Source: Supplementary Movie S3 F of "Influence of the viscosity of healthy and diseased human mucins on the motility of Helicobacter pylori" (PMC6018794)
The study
The authors purify mucins from human stomach surface mucosa, stomach glands and one tumour, measure their microrheology by particle tracking, and film Helicobacter pylori in them. They compare strain J99 wild type with a mutant lacking the adhesins BabA and SabA, and use culture broth and pig gastric mucin as references.

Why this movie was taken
It is one of a set of sample videos of J99 in different media. Here wild-type J99 is in HM3NG, a gland mucin from a normal stomach (15 mg/ml), after 24 hours of incubation at 37 °C; other samples were filmed at 45 minutes and 2 hours. Single-panel phase contrast, 40x objective, no fluorescent marker, focused mid-plane between slide and coverslip at room temperature. Recorded at 33 frames per second for about 9 s; the printed clock runs from 0.03 to 9.00 s. Scale bar 15 µm. The pH of this sample is not stated in the caption.

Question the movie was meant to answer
What is the motility of wild-type bacteria in this gland mucin after 24 hours, and how do individual bacteria behave?

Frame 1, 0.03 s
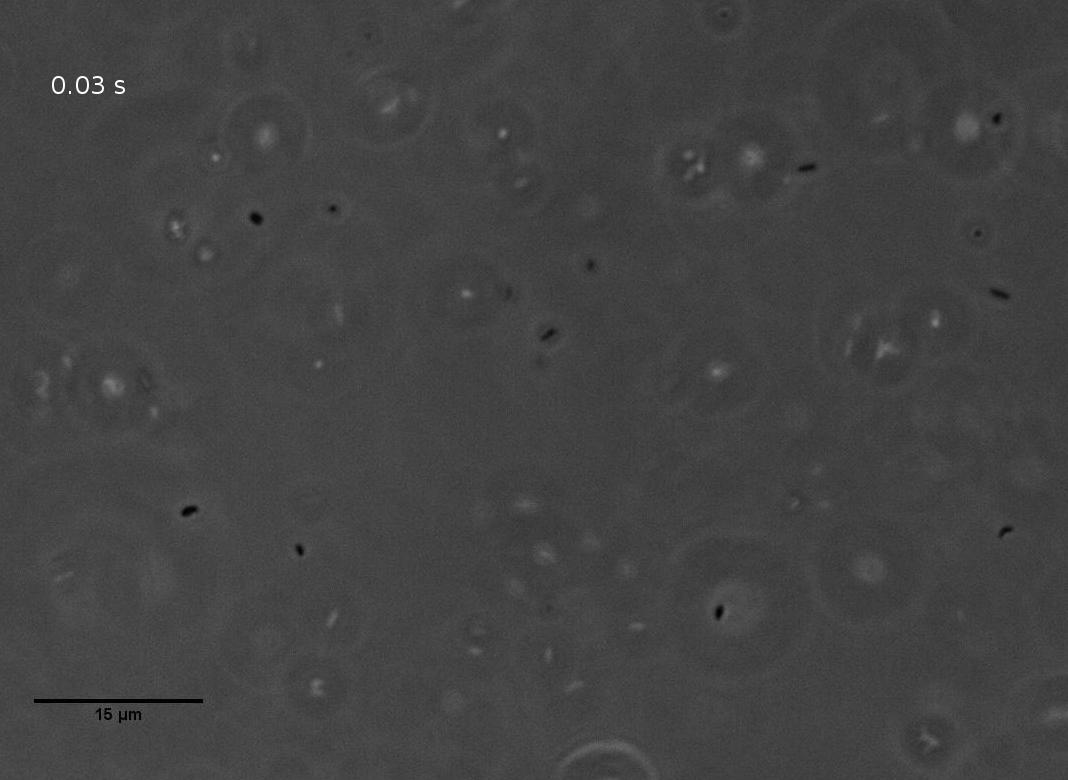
Helicobacter pylori is a curved or helical, roughly micrometre-scale rod, known to swim by rotating a bundle of sheathed flagella at one pole; reversing the motors lets it back up and change direction. Here that motor works against gland mucin, a solution of large glycoproteins whose viscosity slows the cell and whose glycans can be bound by the adhesins BabA and SabA, both present in this wild type. In acid, gastric mucin can gel and trap bacteria, and urease counters this by raising pH; the pH here is not given. The test is how many cells still swim after 24 hours, and whether the others are merely jostled by Brownian motion, tethered or caged.

At the start, about a dozen bacteria lie in focus as dark bodies, the clearest rods about 2 µm long and one, at the right edge, visibly bent. Shorter, rounder profiles may be rods seen end-on or cells turning coccoid, as ageing H. pylori can. Many pale, ringed spots are probably bacteria above or below focus, so the population spreads through the depth of the mucin; a few grouped spots suggest small clumps. Most focused cells stand alone. Flagella are not resolved, and one frame cannot show who is swimming.

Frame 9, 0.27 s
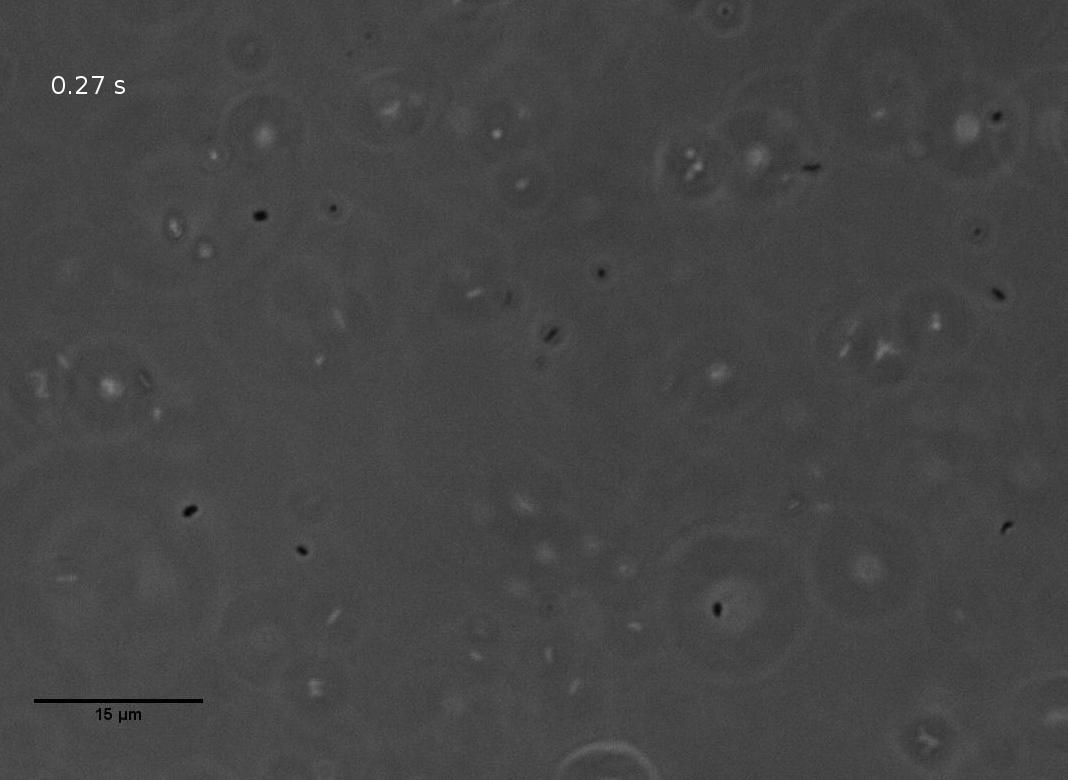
Most of the bacteria are jiggling and turning in place rather than swimming, which suggests fluid mucin around them and little net thrust. In 0.24 s the other focused cells shift by less than about 0.5 µm, roughly what Brownian motion gives a body this size in a fluid a few times more viscous than water. Several reorient: the bent cell at the right edge turns, and a short rod in the lower left swings by tens of degrees. Such freedom argues against a stiff gel clamping these cells, though loose caging or flexible tethering remains possible.

One cell near the centre is the best candidate swimmer, advancing about 1.2 µm in a fairly steady direction, near 5 µm/s. A longer track must show whether it persists, since drift or a large thermal step could contribute. A nearby out-of-focus cell switches between compact spot, arc and short rod within two or three frames, while other pale cells keep their outlines. Thermal turning is too slow for this, so flagella are probably spinning its curved body with the long axis close to the line of sight. Some round profiles are therefore tilted rods, not coccoid forms.

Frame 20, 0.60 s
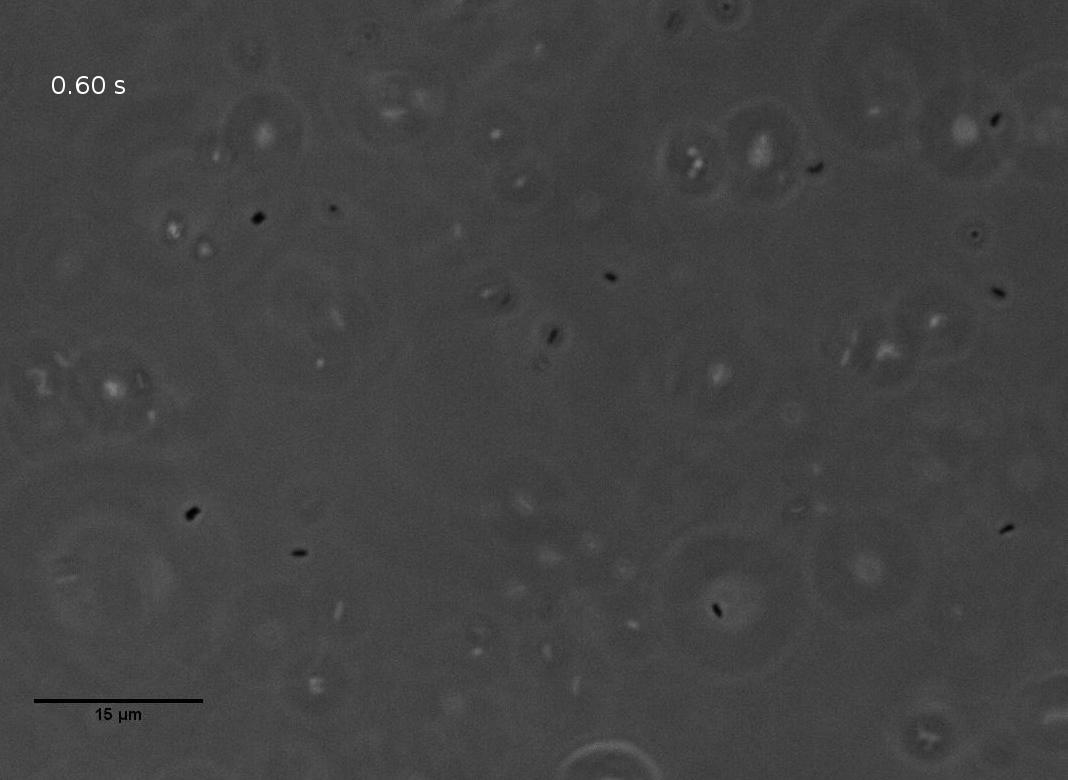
At least one bacterium is probably swimming. A defocused cell beside the central group travels along a nearly straight path for about 2.4 µm in 0.2 s, near 11 µm/s. Its neighbours barely shift, which argues against bulk flow, and thermal motion would rarely give such steady steps, so rotating flagella are the likely cause. This cell is outside the focal plane, so the sharp cells alone may understate motility.

The focused cells still mostly jiggle in place, moving about 0.1–0.4 µm in 0.33 s. The candidate near the centre shifts about 0.9 µm, only 3 µm/s, as its outline turns between round and rod-like. It keeps its earlier heading, however, and is now about 2 µm from where it began, while no other focused cell has gone beyond 0.8 µm, so slow swimming is more likely than a thermal excursion.

Several other rods turn by tens of degrees, and the right-edge cell looks straighter as it rotates. They are free to rotate, but whether they are idle, tethered or loosely caged remains open.

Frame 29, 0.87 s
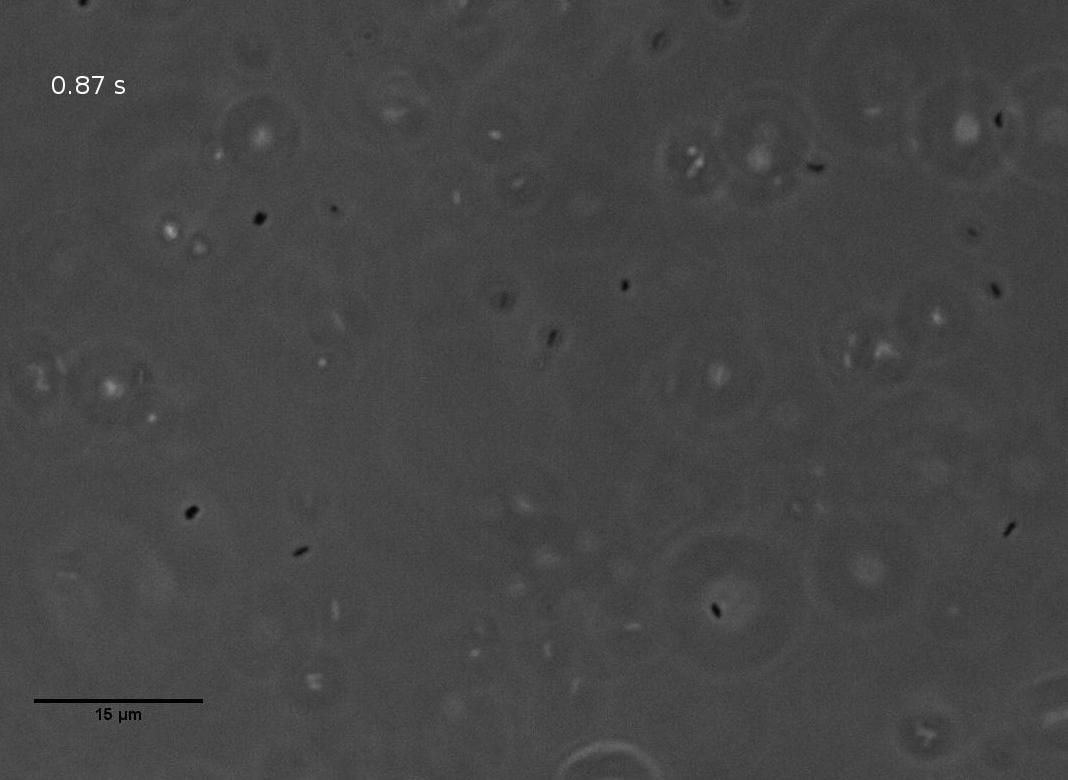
A further bacterium is probably swimming. A slightly defocused rod near the top edge travels about 2.3 µm in 0.27 s, near 9 µm/s, in small steps along much the same heading, while the ringed cell beside it barely moves. Differing from its neighbour argues against bulk flow, so flagellar thrust is the likely cause.

The focused cell near the centre advances about 1.4 µm, near 5 µm/s, while turning from a short rod to a rounder profile. It has now gone about 3.6 µm along nearly one heading since the start, several times farther than any other focused cell, so it is very probably swimming. Its changing outline again supports tilting over coccoid conversion.

Most other focused cells shift no more than about 0.3 µm. Several still rotate freely, including a rod near the right edge that swings by tens of degrees. Motility therefore appears to differ between cells sharing the same mucin, which suggests idle motors or local tethering rather than uniform gel trapping.

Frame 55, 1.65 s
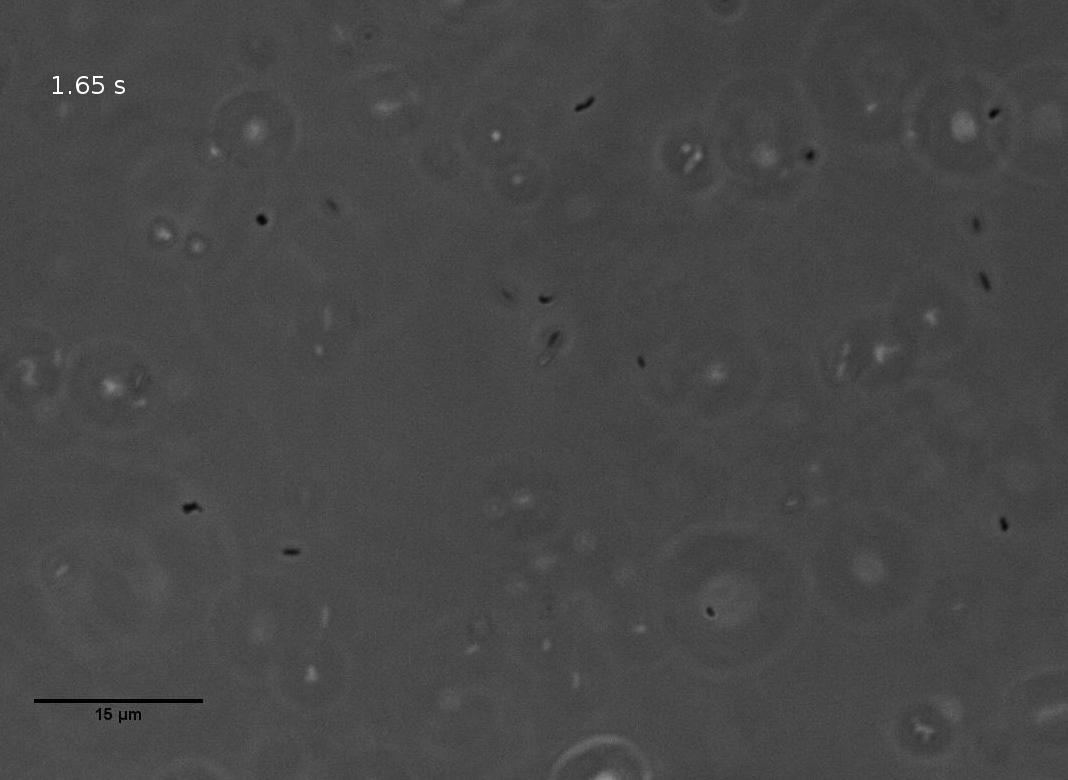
The focused cell near the centre is now clearly swimming. It advances about 7 µm in 0.78 s, near 9 µm/s, along a gently curving path, too far and too steady for thermal motion. The rod from near the top edge keeps its heading for about 9 µm, near 11 µm/s, rising or descending into focus as a visibly curved body. A third bacterium, probably the pale cell that had been spinning beside the central group, crosses into focus and moves away from a defocused neighbour that stays put, covering about 3 µm in 0.5 s. Its outline cycles from dot to arc to rod about every three frames, as expected if rotating flagella turn its curved body roughly ten times a second.

The three travel in different directions, so bulk flow cannot explain them; each is presumably driven by its own flagella. None makes a sharp reversal. Gland mucin therefore still permits sustained swimming after 24 hours.

Most other focused cells shift about 1.2 µm or less while turning, still consistent with Brownian motion. Whether their motors are idle or adhesin binding holds them loosely remains unresolved.

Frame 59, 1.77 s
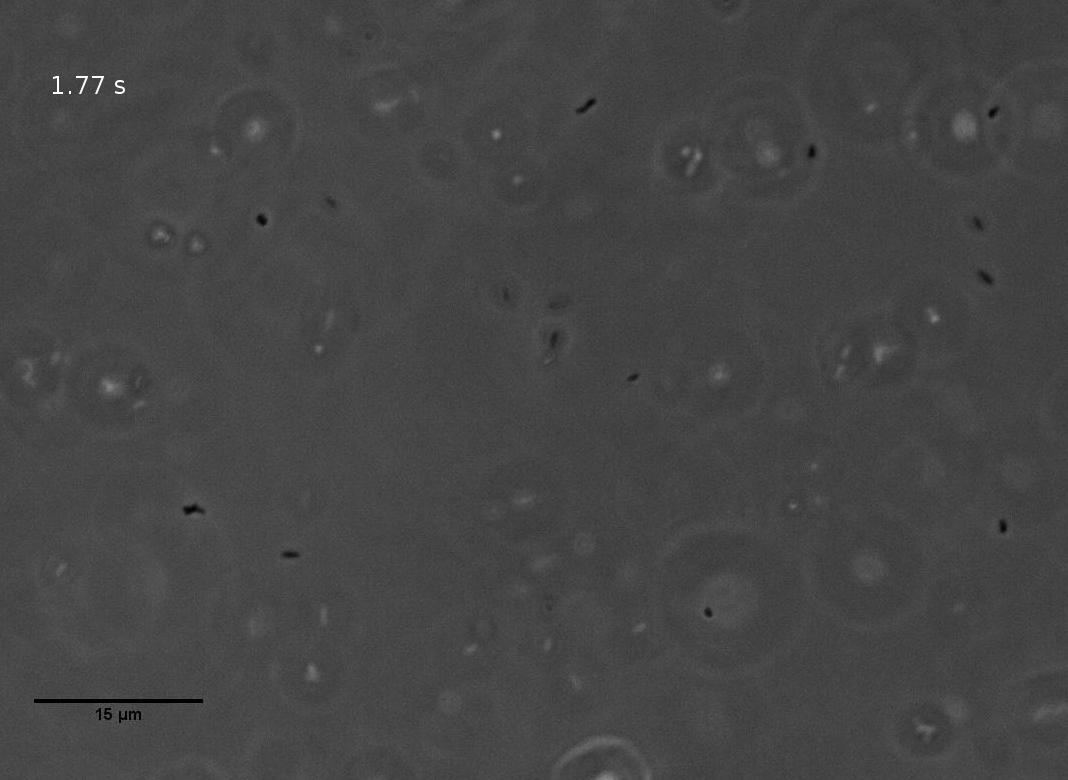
One of the swimmers reverses while two others run on. The curved rod in the upper centre, the cell that came in from the top edge, goes on about 0.7 µm until 1.71 s and then backs up about 0.8 µm along the line of its long axis, near 12 µm/s each way, with no halt longer than a frame. Its net shift is small only because the two legs cancel. The body does not turn round and the switch is very fast, so the flagellar motors probably changed their sense of rotation; adhesin capture would have stopped the cell instead.

The focused cell near the centre continues along its curving path, covering about 1.6 µm in 0.12 s (roughly 13 µm/s) in steps that share one heading, while its body axis swings from steep to nearly flat. The mucin around it evidently yields to flagellar thrust. The third swimmer, in the central group, advances about 1.2 µm and blurs as it goes, so it is leaving the focal plane; its two nearest neighbours hardly shift.

The remaining focused cells still jiggle and turn within about 0.4 µm.

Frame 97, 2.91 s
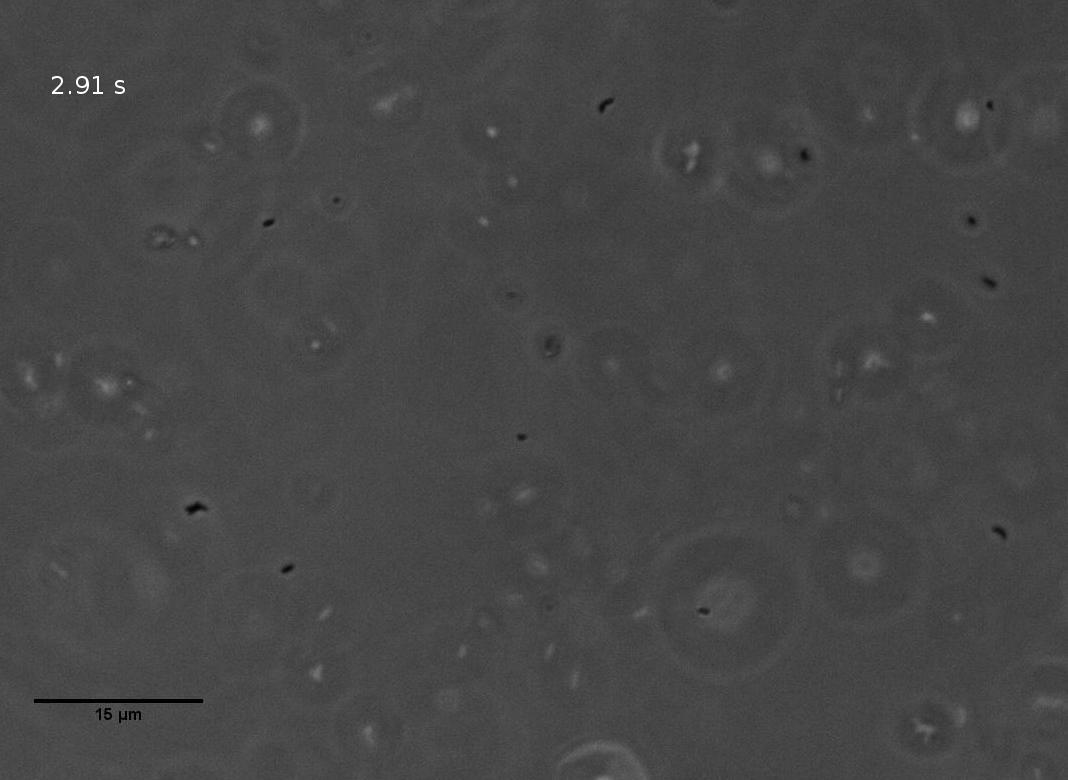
The curved rod in the upper centre now shows repeated run-reversal swimming. It goes on backing up for about 3.3 µm at 10 µm/s, dwells for roughly 0.2 s, runs forward again for about 3.5 µm near 12 µm/s, backs up about 1.6 µm and then stops at 2.73 s. It retraces its path without turning its body round, so its flagellar motors probably switch rotation. Its bend flips from side to side about five times a second during the runs but holds still in the dwell and the final stop, as expected if the body rolls only while the flagella spin. H. pylori is known to run, reverse and reorient, with fewer reversals in mucin than in broth (PMC10058440).

The focused central swimmer neither stops nor reverses. It covers about 11 µm in 1.14 s at a fairly steady 8–12 µm/s, its path curving smoothly, so no mucin barrier halts it over this distance. The third swimmer becomes a pale ringed spot and slows, so part of its motion is probably now along the viewing axis. A pale cell near the upper-centre rod swims in about 5 µm, then halts.

Most other focused cells move about 1 µm or less while turning, so a non-swimming majority persists beside active swimmers.

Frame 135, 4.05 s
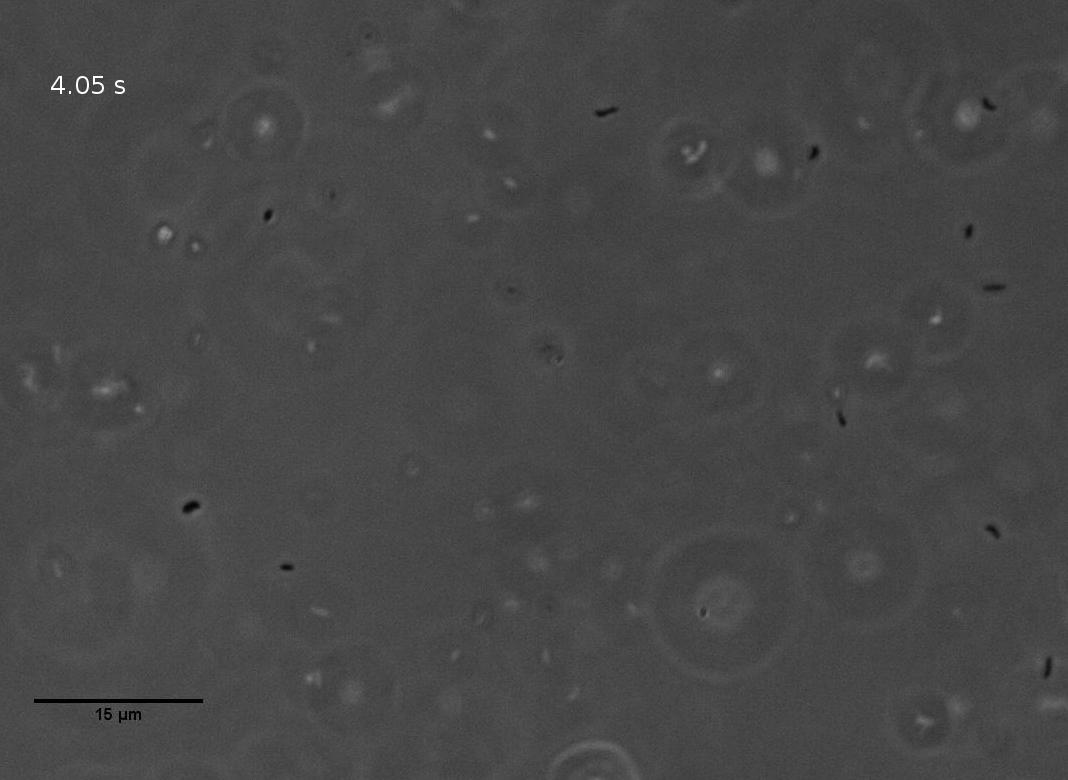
Swimming continues in several cells, and it is spread through the depth of the mucin. The central swimmer covers another 10 µm or so at about 9 µm/s without stopping or reversing. It fades into a pale ringed spot, and its slightly slower late steps probably reflect motion along the viewing axis. A pale bacterium leaves the clump near the left edge and travels about 9 µm at roughly 8 µm/s while its neighbour stays put, so proximity to a clump does not necessarily hold a cell. Another swimmer comes into focus at the lower right, at about 8 µm/s.

The curved upper-centre rod, the cell that reversed, shifts only about 0.7 µm as it swings flat. Its pause now exceeds a second. Its bend, which flipped several times a second while it swam, first stays fixed and then turns over only slowly, so its flagella are probably not spinning the body. Arrested motors fit this better than a cell held by mucin with its motors running; cells stuck in acid-gelled pig mucin are known to keep rotating (PMC10673263).

A pale rod on the right comes into focus, shifting 2 µm, which could be slow swimming or diffusion. Most other focused cells turn within about 1 µm, as Brownian motion predicts.

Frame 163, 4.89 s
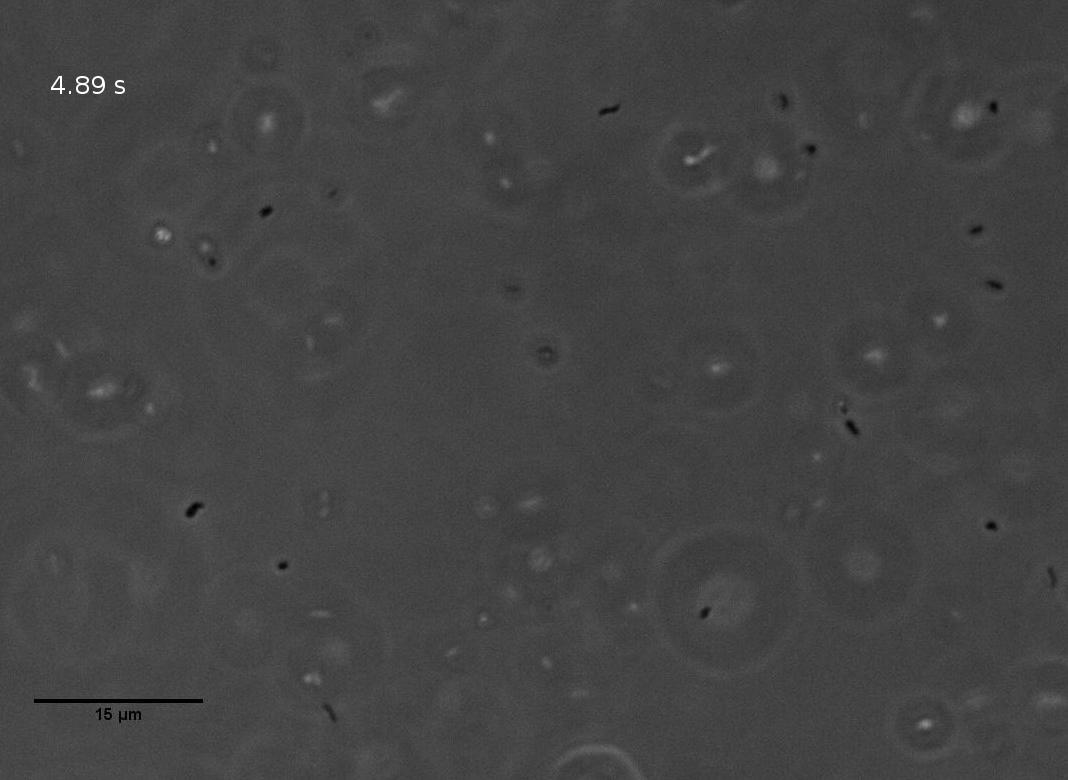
Swimmers in this mucin differ in speed, and two newcomers are the fastest tracked so far. A slender, slightly bent cell entering at the bottom edge covers about 7 µm in 0.42 s, near 16 µm/s, and another from the top edge about 8 µm in 0.57 s, near 15 µm/s. Both hold nearly constant speed, so flagellar thrust is sustained and the mucin yields without stop-and-go. The lower-right swimmer continues along the right edge at roughly 10 µm/s. The cell that left the clump near the left edge swims on for another 7 µm at about 8 µm/s, passes through focus and ends beside a pale cell about 15 µm from the clump; whether it will stick cannot yet be told.

This twofold range could reflect differences in motor output, cell shape, local mucin or tilt out of plane. Because swimmers enter from outside, tallying them as they appear would overstate the motile fraction.

The curved upper-centre rod still only rocks in place, its pause now just over 2 s. Its bend still turns over slowly, which favours motor arrest over a tether with running motors. Most focused cells still turn within about 1 µm.

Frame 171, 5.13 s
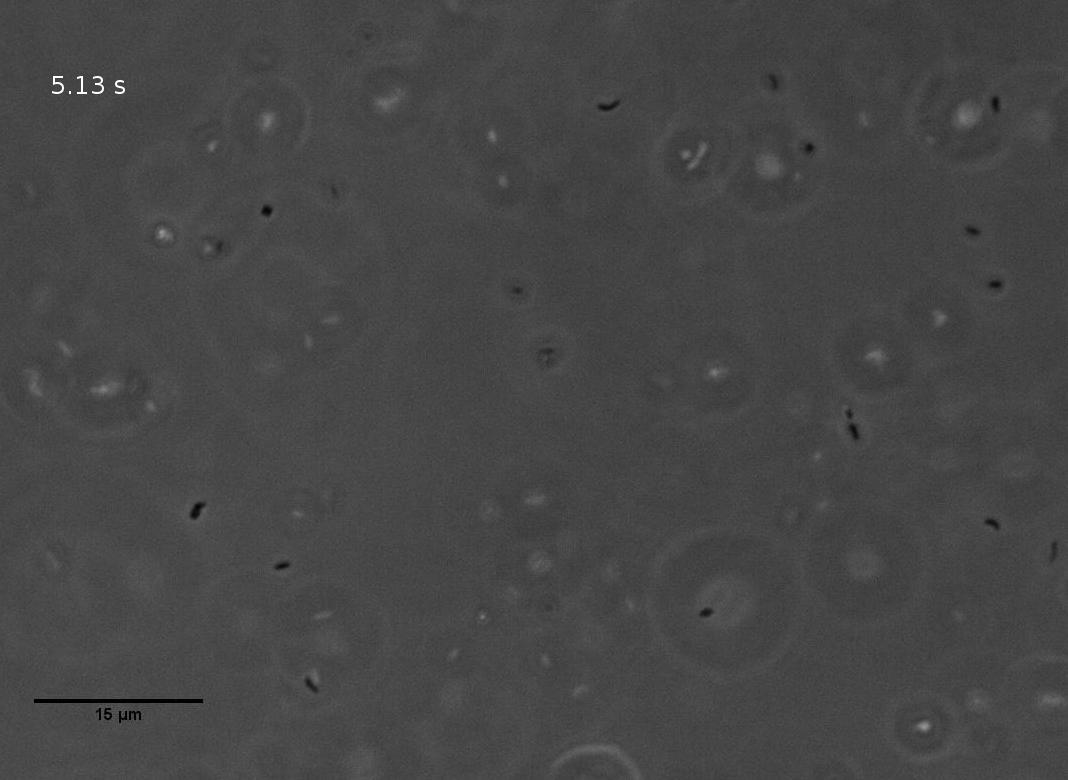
A second bacterium now reverses. The fast swimmer that came in from the top edge stops advancing within about 0.03 s, then backs toward that edge, covering roughly 2.5 µm in 0.2 s (near 14 µm/s). So quick a switch suggests a change in motor rotation rather than adhesin capture, and it shows that this mucin lets cells move either way.

The slender cell from the bottom edge continues without a halt, slowing to about 12 µm/s as it passes close to a pale neighbour. The right-edge swimmer holds about 9–10 µm/s.

The cell that had come from the left-edge clump moves about 1.5 µm along a short arc around its new pale neighbour, slower than its approach. It could be sliding past, loosely attached, or at a different depth.

The upper-centre rod still rocks in place. Two rounded profiles open into rods, one visibly curved, again favouring tilted rods over coccoid forms.

